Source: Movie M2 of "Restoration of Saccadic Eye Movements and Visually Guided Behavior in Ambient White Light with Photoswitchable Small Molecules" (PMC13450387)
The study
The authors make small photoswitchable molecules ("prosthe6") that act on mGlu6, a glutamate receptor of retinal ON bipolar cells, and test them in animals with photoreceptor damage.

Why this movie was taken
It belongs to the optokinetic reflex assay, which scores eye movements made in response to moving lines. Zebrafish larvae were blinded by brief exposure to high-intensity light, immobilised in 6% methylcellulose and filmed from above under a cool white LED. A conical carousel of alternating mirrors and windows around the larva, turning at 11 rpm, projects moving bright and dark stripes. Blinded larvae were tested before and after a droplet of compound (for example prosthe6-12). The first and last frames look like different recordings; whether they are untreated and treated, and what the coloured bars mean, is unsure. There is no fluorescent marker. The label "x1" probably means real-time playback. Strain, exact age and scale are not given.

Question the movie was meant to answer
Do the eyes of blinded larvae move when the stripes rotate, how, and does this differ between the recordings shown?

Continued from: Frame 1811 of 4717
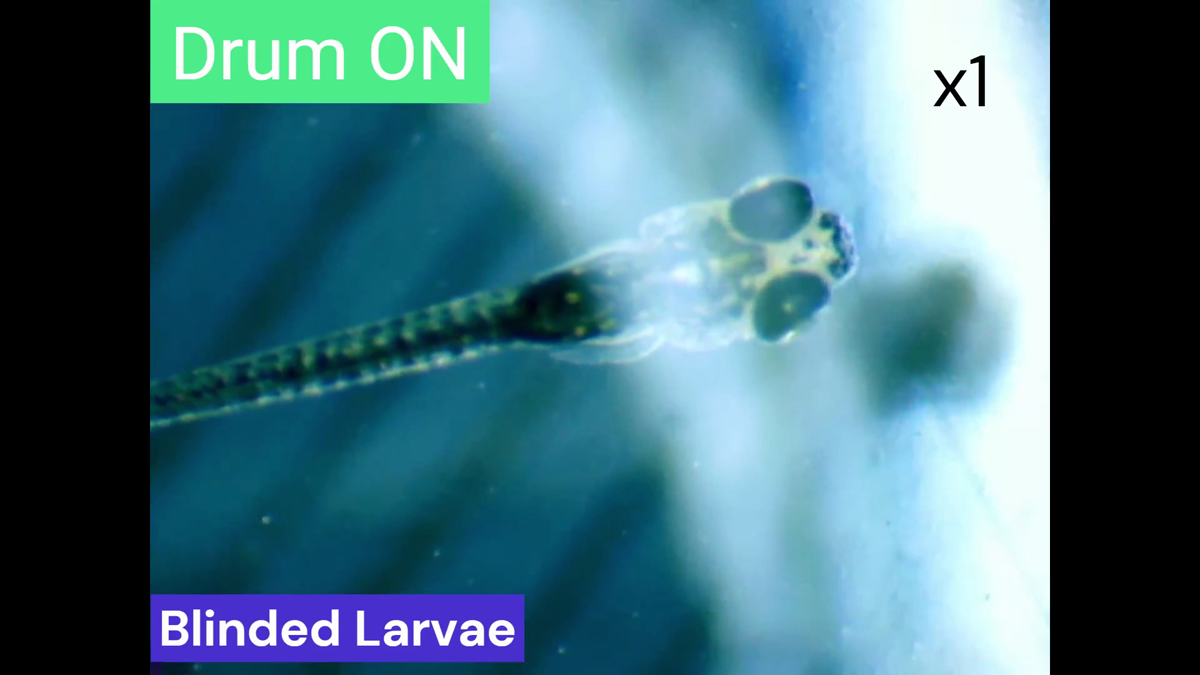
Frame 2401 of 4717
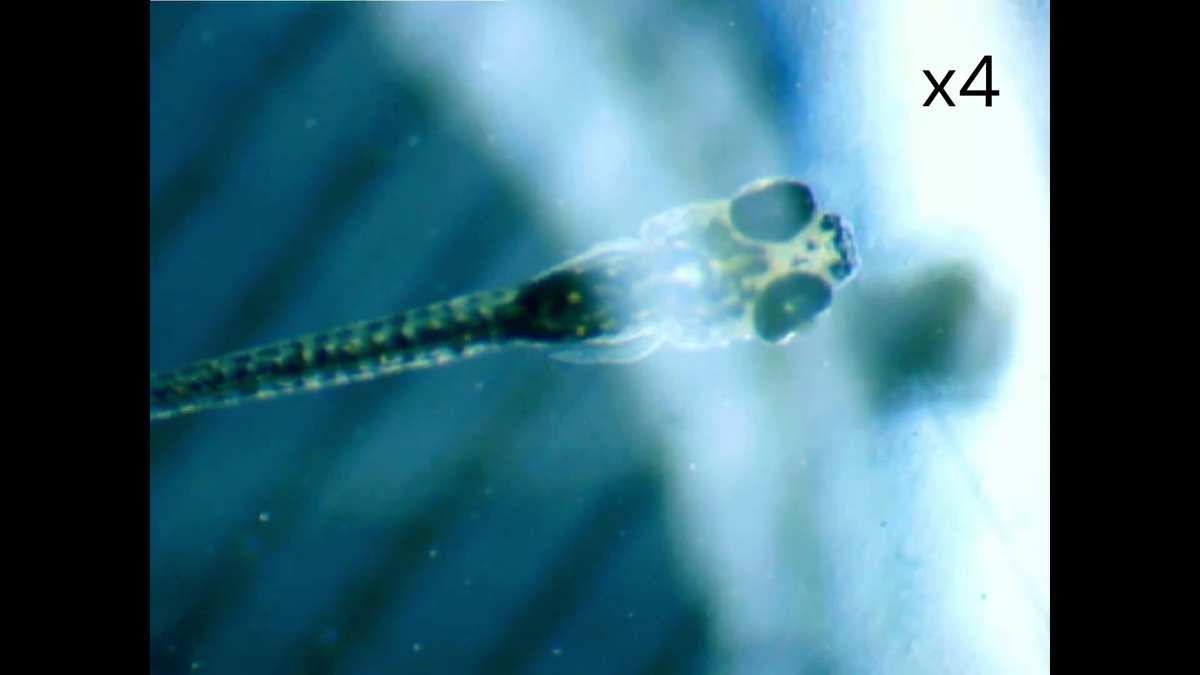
The blinded larva keeps shifting its gaze between two directions while the drum is on. From the held leftward position both eyes turn about 25° to its right, return left by about 32°, turn right again and go left once more, pausing about 150 frames between turns. The head hardly moves. Every turn reverses the one before it, unlike stripe following, in which fast resets keep going the same way. In other larval zebrafish, hindbrain circuits generate a largely alternating left–right saccade rhythm even in the dark, with fixations of 2–50 s (PMC8260785), and that rhythm probably continues here without visual drive.

Between turns gaze slides rightward, by 4–5° per 100 frames from the left and about 2° from the right. These speeds match the drum-off period, so integrator leak explains them and no clear slow phase remains to credit to the stripes.

At the end the eyes are still leftward, but the drum and blinding labels have gone and playback is marked ×4. This probably begins a sped-up passage, perhaps around compound addition, though no droplet is visible. Eye movements will now look faster for technical reasons, so neither treatment nor recovery can be inferred yet.

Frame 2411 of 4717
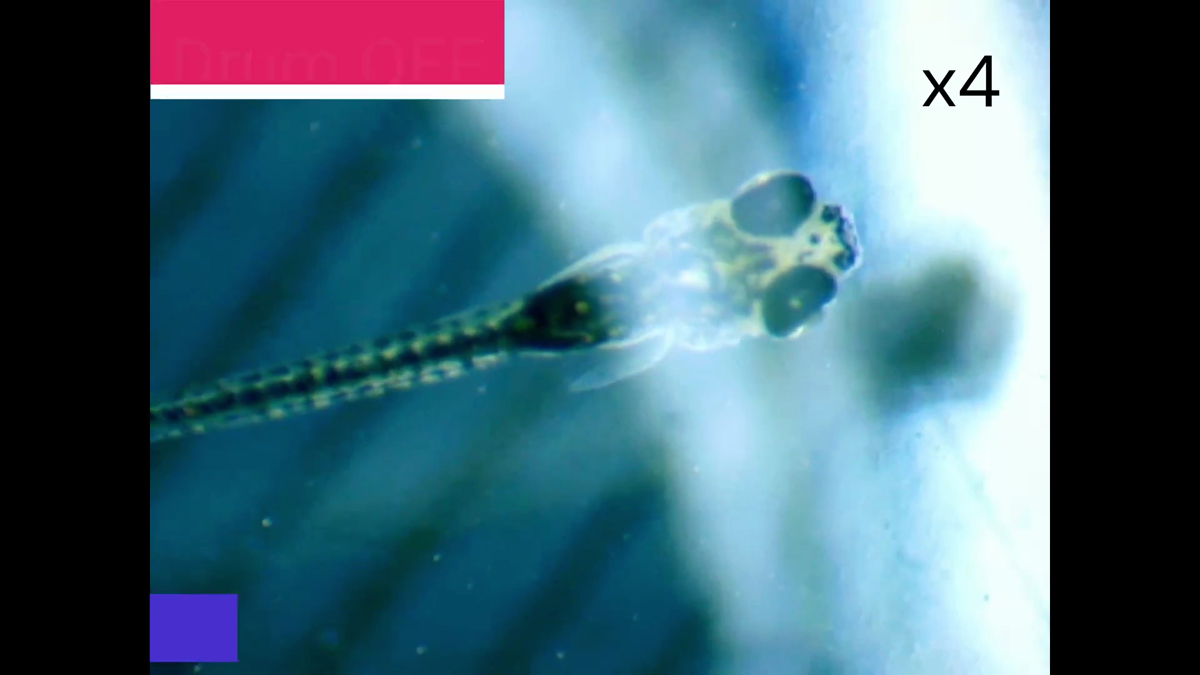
The blinded larva moves its right pectoral fin, which now stands out from the flank instead of lying folded against it, while its posture differs slightly from a moment earlier. The head lies a little further toward its left and the tail toward its right, and the particles in the methylcellulose have shifted as well. All this coincides with the change to ×4 playback, so a cut in the recording, with some unseen time between, probably explains the jump in posture. The fin position itself still requires fin muscle to have acted, as in a weak swimming or balancing attempt against the stiff medium; no tail beat is seen.

Gaze is leftward, several degrees further than before. Because this difference also falls across the probable cut, it may be a new leftward saccade that was not shown. A faint "Drum OFF" label is appearing, so another drum-off period is beginning. The preparation looks the same, but treatment is still unstated, and this movement is not evidence of vision.

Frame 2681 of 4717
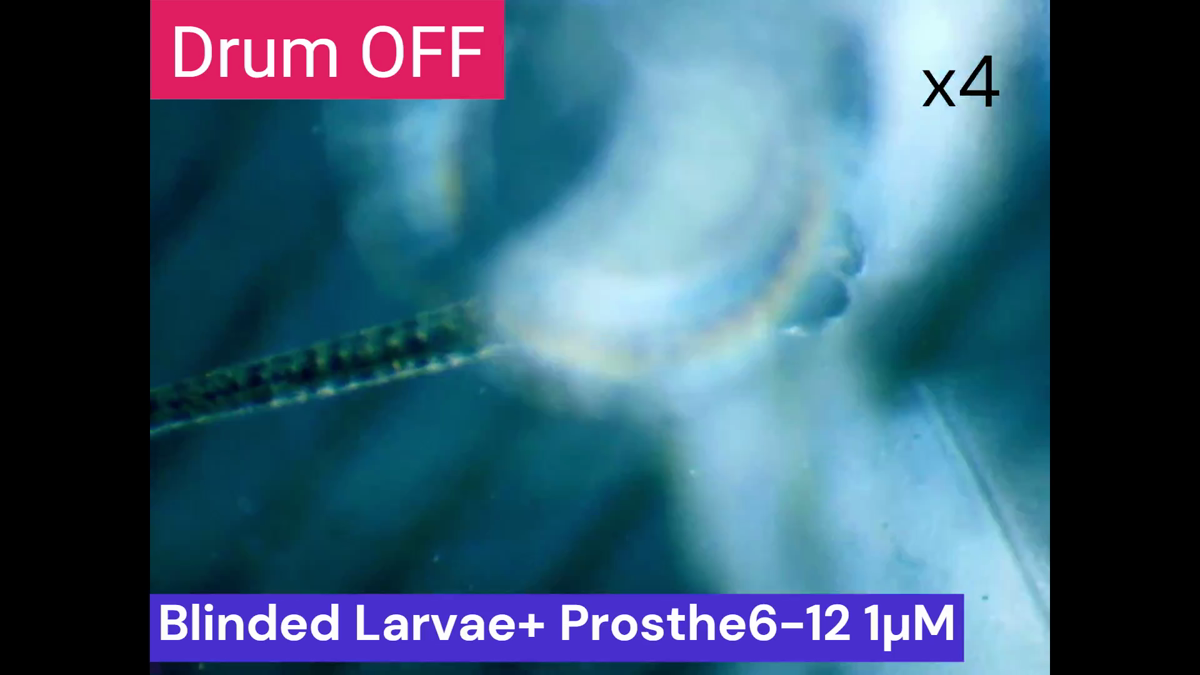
The blinded larva is probably receiving Prosthe6-12 only at the end of this interval, so the eye movements before it are best treated as pre-drug activity despite the "1 µM" label. A large, blurred, rounded object comes in above the head and trunk, most likely a pipette tip or the droplet, and hides the eyes.

At the start the larva beats its pectoral fins: the right fin is raised and lowered and at one point both fins are out, with small jerks of the body. Fin muscles are therefore active, perhaps in a weak attempt to swim or balance, though the trunk stays straight. With the drum off, gaze then slides rightward from the left, turns right, returns left by about 30°, and repeats the right–left pair before the object arrives. The alternation is that of the spontaneous saccade circuit, and at ×4 both the turns and the slides look faster than they were.

To work, the compound must spread through the methylcellulose, enter the eye and reach mGlu6 on ON bipolar dendrites, where it could let light change receptor activity. None of this is visible yet.

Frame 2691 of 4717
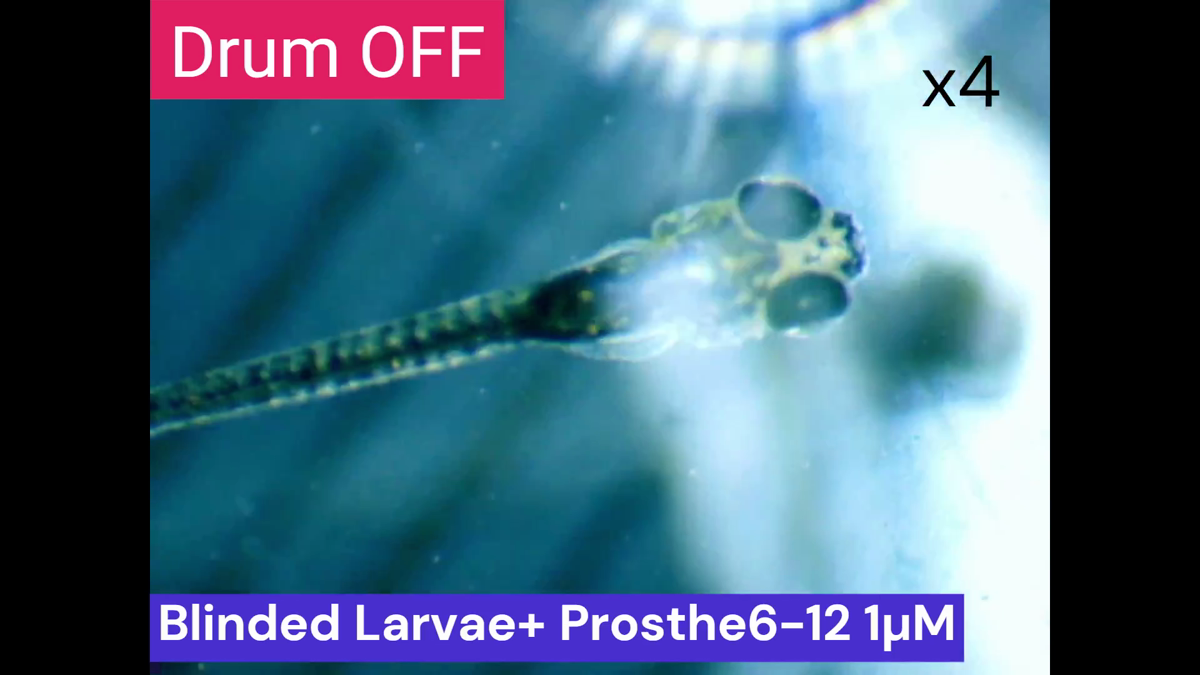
The blinded larva stays still through what is probably the delivery of Prosthe6-12. The large object has moved off to the larva's left, leaving the head clear, and the tail and trunk lie where they were. The larva therefore makes no visible escape bend or swimming attempt, although methylcellulose could mask a weak one.

The left eye now angles forward toward the midline, while the right lies nearly parallel to the head. This suggests gaze is no longer held as far leftward as before, but any turn happened while the eyes were hidden, and it cannot be timed or linked to the compound.

Light over the head and in front of the snout has changed, probably because a droplet or the withdrawing tip bends it. Even at ×4, this interval probably covers only a second or two, too short for much ligand to diffuse through the medium and eye tissue to mGlu6 on bipolar cells. With the drum off, restored motion vision is still untested.

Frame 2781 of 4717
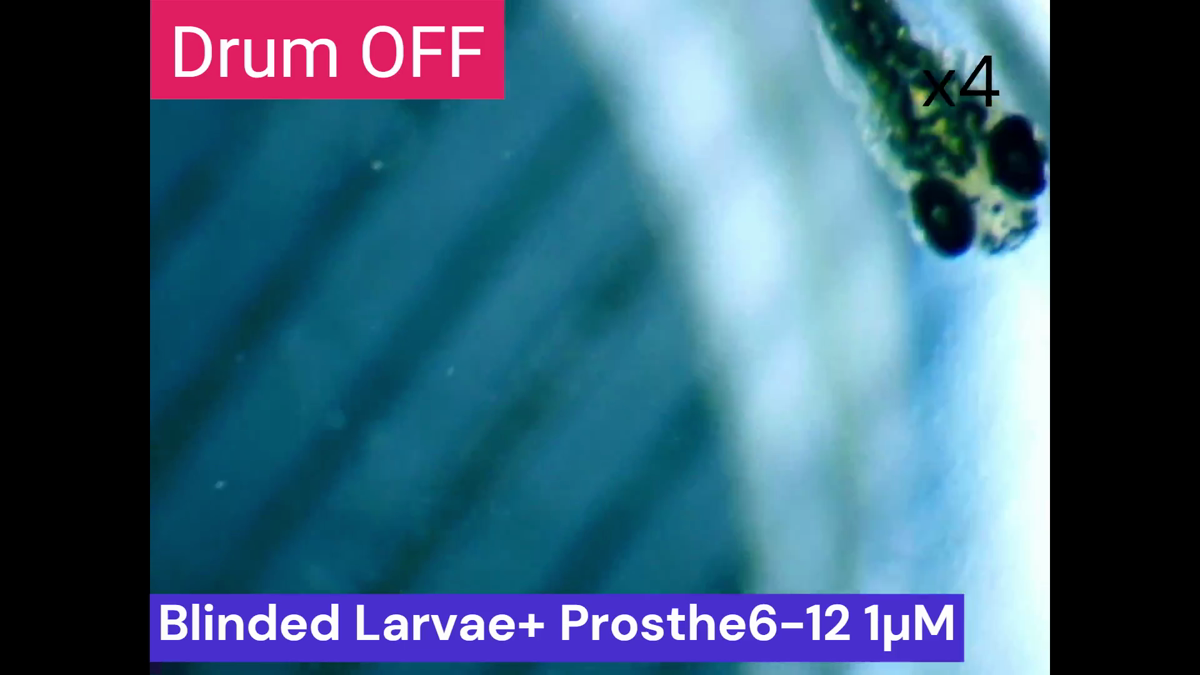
The larva is turned in its medium by the handling around compound addition, and shows no new eye movement afterwards. Early in the interval the large ringed object, most likely the pipette tip, returns and sits directly over the head; at the next view it has gone and the larva's whole axis lies about 70° further toward its right, with the trunk straight and both fins folded. The tip or the fluid it delivered is therefore the likeliest cause. An escape or swim could also do this, since touch or flow often triggers one in zebrafish larvae, but no tail bend is seen. At the end it is carried bodily toward its left, a sideways shift that trunk muscles would not easily produce, so the dish or medium was probably moved.

Between these shifts, both eyes keep a near-parallel angle to the head, probably for several real seconds at ×4. Such pauses also occurred before treatment.

The head melanophores and eyes look darker together; zebrafish pigment dispersion usually takes minutes, so the glare has simply cleared. With the drum off, any mGlu6-driven recovery remains untested.

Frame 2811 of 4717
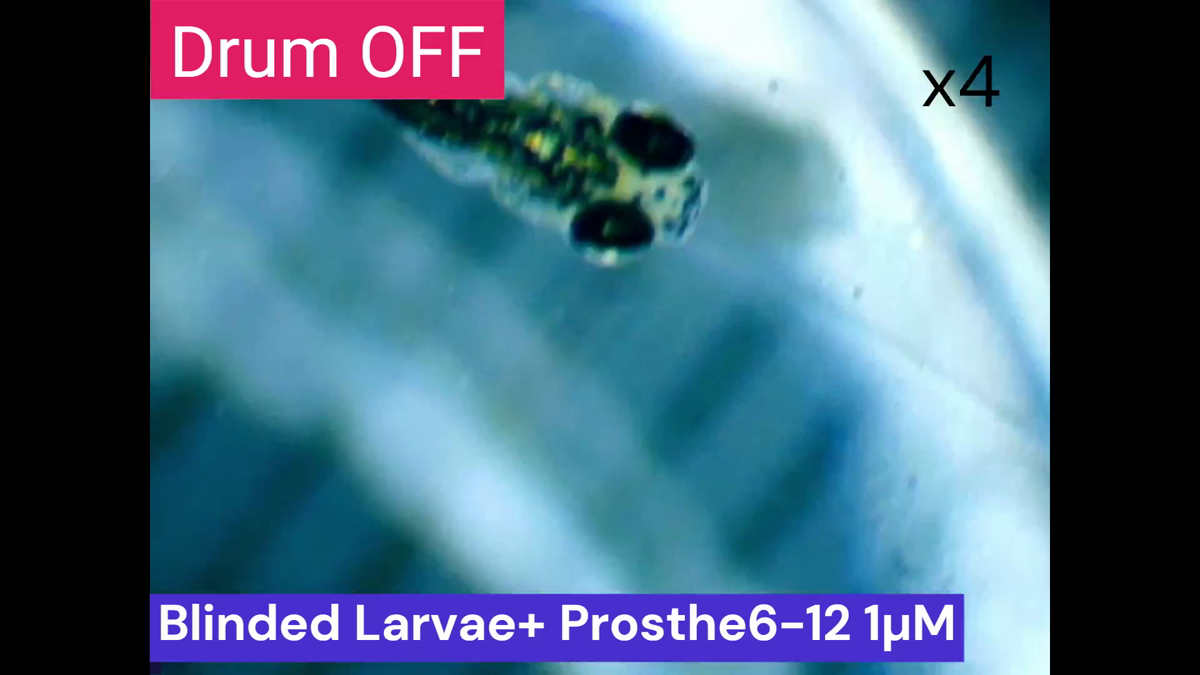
The larva is most likely being carried with its dish, not swimming. The head leaves view, the straight tail sweeps through, and the head returns with its axis turned roughly 25–30° toward the larva's left, while the dish rim shifts too. A swimming trunk would show bends from alternating muscle contraction, but the tail is straight whenever visible, so repositioning after compound addition fits better.

Once the head returns, the right eye angles forward toward the midline while the left lies almost parallel to the head. Compared with before, gaze has probably shifted somewhat leftward, though the new orientation makes this uncertain. A spontaneous saccade is possible. Rotation could also drive the vestibulo-ocular reflex: its slow phase would counter the head turn, but a quick phase could move the eyes with it. Neither requires retinal input, and the movement itself was out of view.

The eyes hold their angle over the last frames. With the drum off, light signalling through Prosthe6-12 and mGlu6 remains untested.

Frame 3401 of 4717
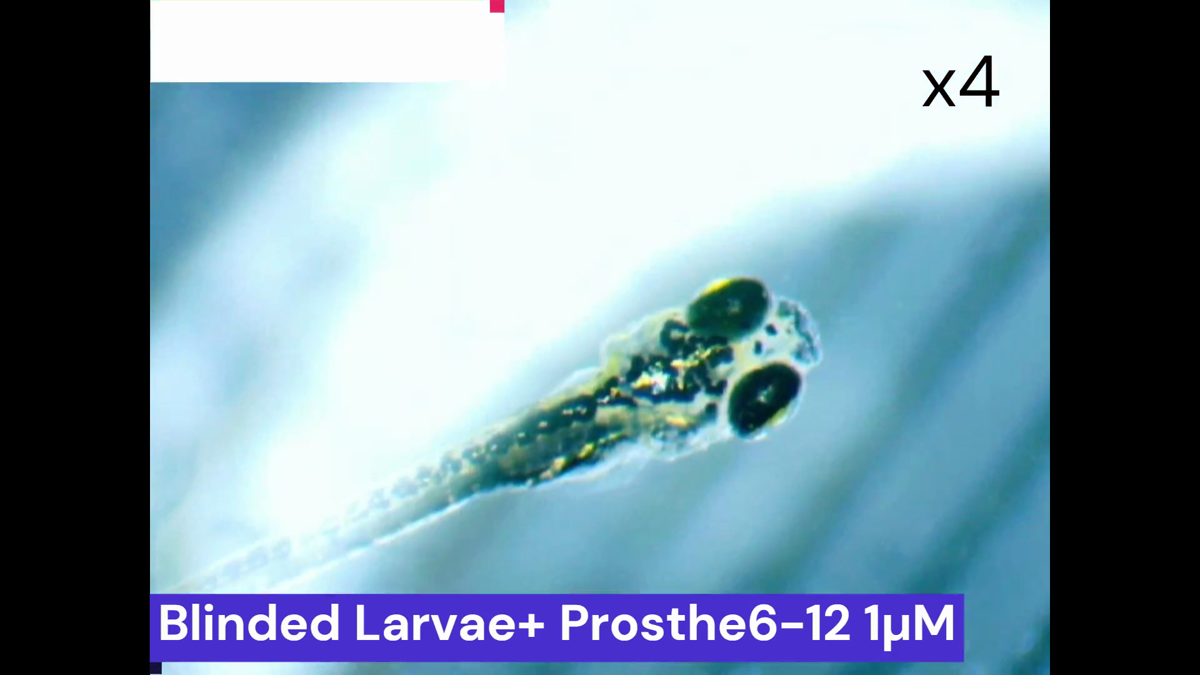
The larva swims off under its own power, which shows that its spinal circuits and trunk muscles work and that the medium no longer holds it. It first rests straight and belly-down with the drum off while its eyes turn right, left, right, left and right again within about 80 frames. Then the trunk and tail curve into a strong bend, the head swings to the larva's right, and it is gone from view at the next sample although the dish stays exactly where it was. Moving the dish could not do that. An escape response to a disturbance is possible, but the trigger is not seen.

The dish is then moved, probably to find the larva, which lies on its side with one eye and the pale belly wall toward the viewer. Loss of balance or handling could explain that posture. It is finally upright again and repositioned, with both eyes turned to its left.

The quick alternating gaze shifts matter: with no stripes moving, the treated larva already turns its eyes every few real seconds at ×4, so frequent turns alone will not show restored vision. Rightward gaze holds fairly steady for most of its pauses. Handling and swimming should help Prosthe6-12 reach the eye, though its entry into the retina is invisible. The drum-off label is disappearing and the picture brightens abruptly, so a new recording through the treated test probably starts here.

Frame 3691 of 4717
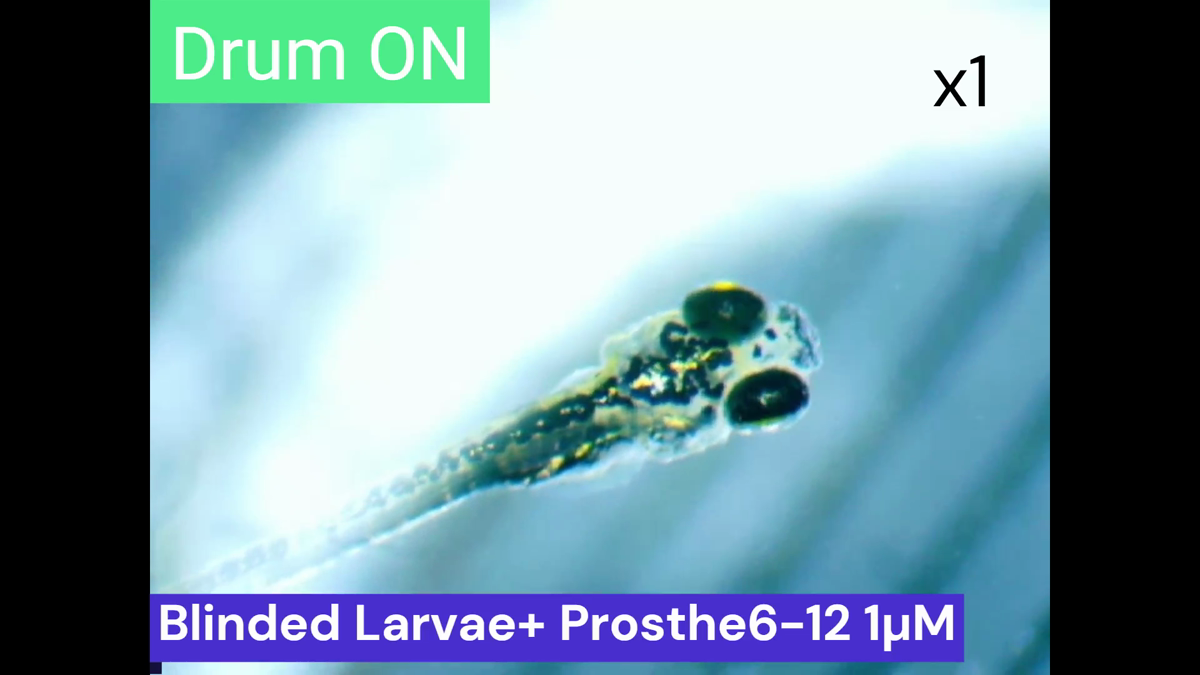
The treated larva's eyes now show a sawtooth with the drum on: slow turning to its right, interrupted by fast turns to its left. After an initial rightward position, probably from around the start of the recording, both eyes jump left by about 20° and then slide right by 6–10° before a fast turn of about 10° returns them leftward. This happens twice in succession, and the stretch ends with a larger fast turn to the right. The head is nearly still and the eyes turn together, so the paired eye muscles produce it.

This is the direction and shape of following in the non-blinded companion larva, whose eyes also sweep right and reset left. Before treatment, gaze slid rightward too, but at only 4–5° per 100 frames and with alternating turns; here it slides at 10–16°. A leakier integrator could also speed the slide, and stirring or arousal could add turns, so restored tracking is likely but not proven. The comparison also depends on the ×1 label being right.

For Prosthe6-12 to support tracking, its effect on mGlu6 would have to rise and fall as bright and dark stripes pass, changing TRPM1 current in different bipolar cells in sequence. Being light-sensitive alone would not supply motion information.

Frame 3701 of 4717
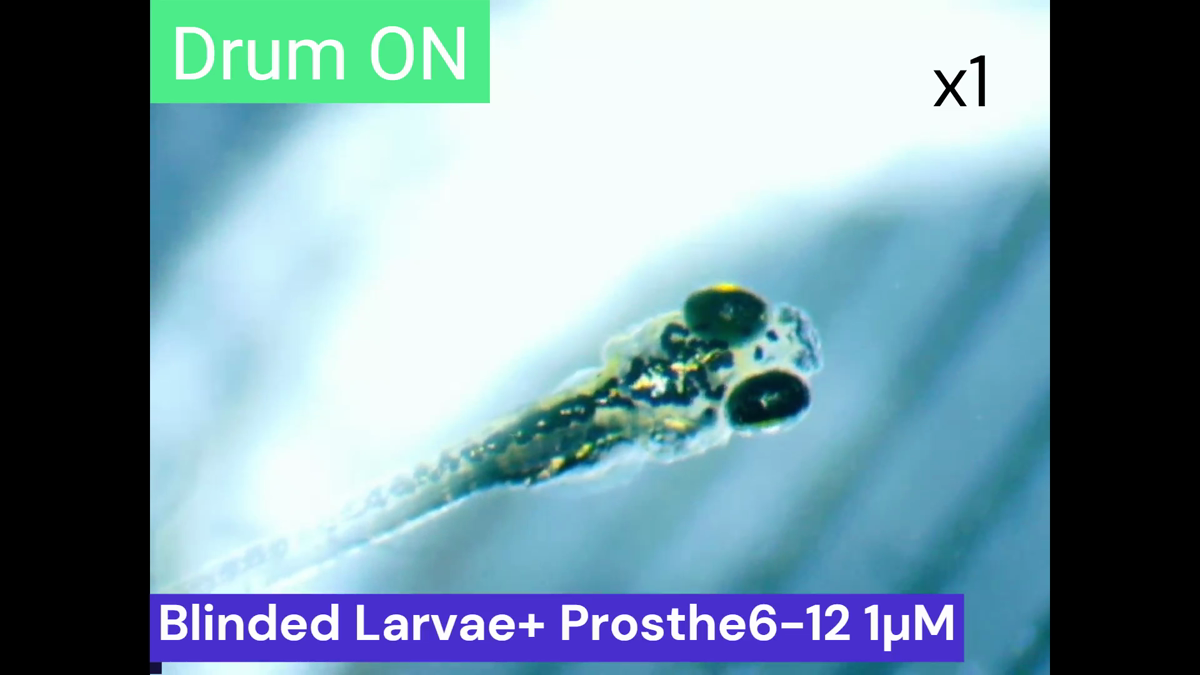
The treated larva's eyes stay on the right after the last large turn and rotate slightly further right, with no fast reset yet. The change is only a degree or so in the right eye and perhaps more in the left, whose outline is harder to measure. The head does not turn with them. It continues the rightward movement that began as soon as the turn ended, and goes in the same direction as the slow phases seen earlier in this test.

Over ten frames the stripes should have advanced about 20°, yet even the non-blinded companion larva turns its eyes only about 1° in that time. An unremarkable-looking hold is therefore what following of such fast stripes would look like at this scale, and it cannot be counted against restored vision. Slow relaxation by a leaky integrator would look the same. For following, Prosthe6-12 would need to switch, and mGlu6 signalling to reverse, quickly enough to keep pace with the stripes; a slower response would blur the motion signal. Neither can be judged here.

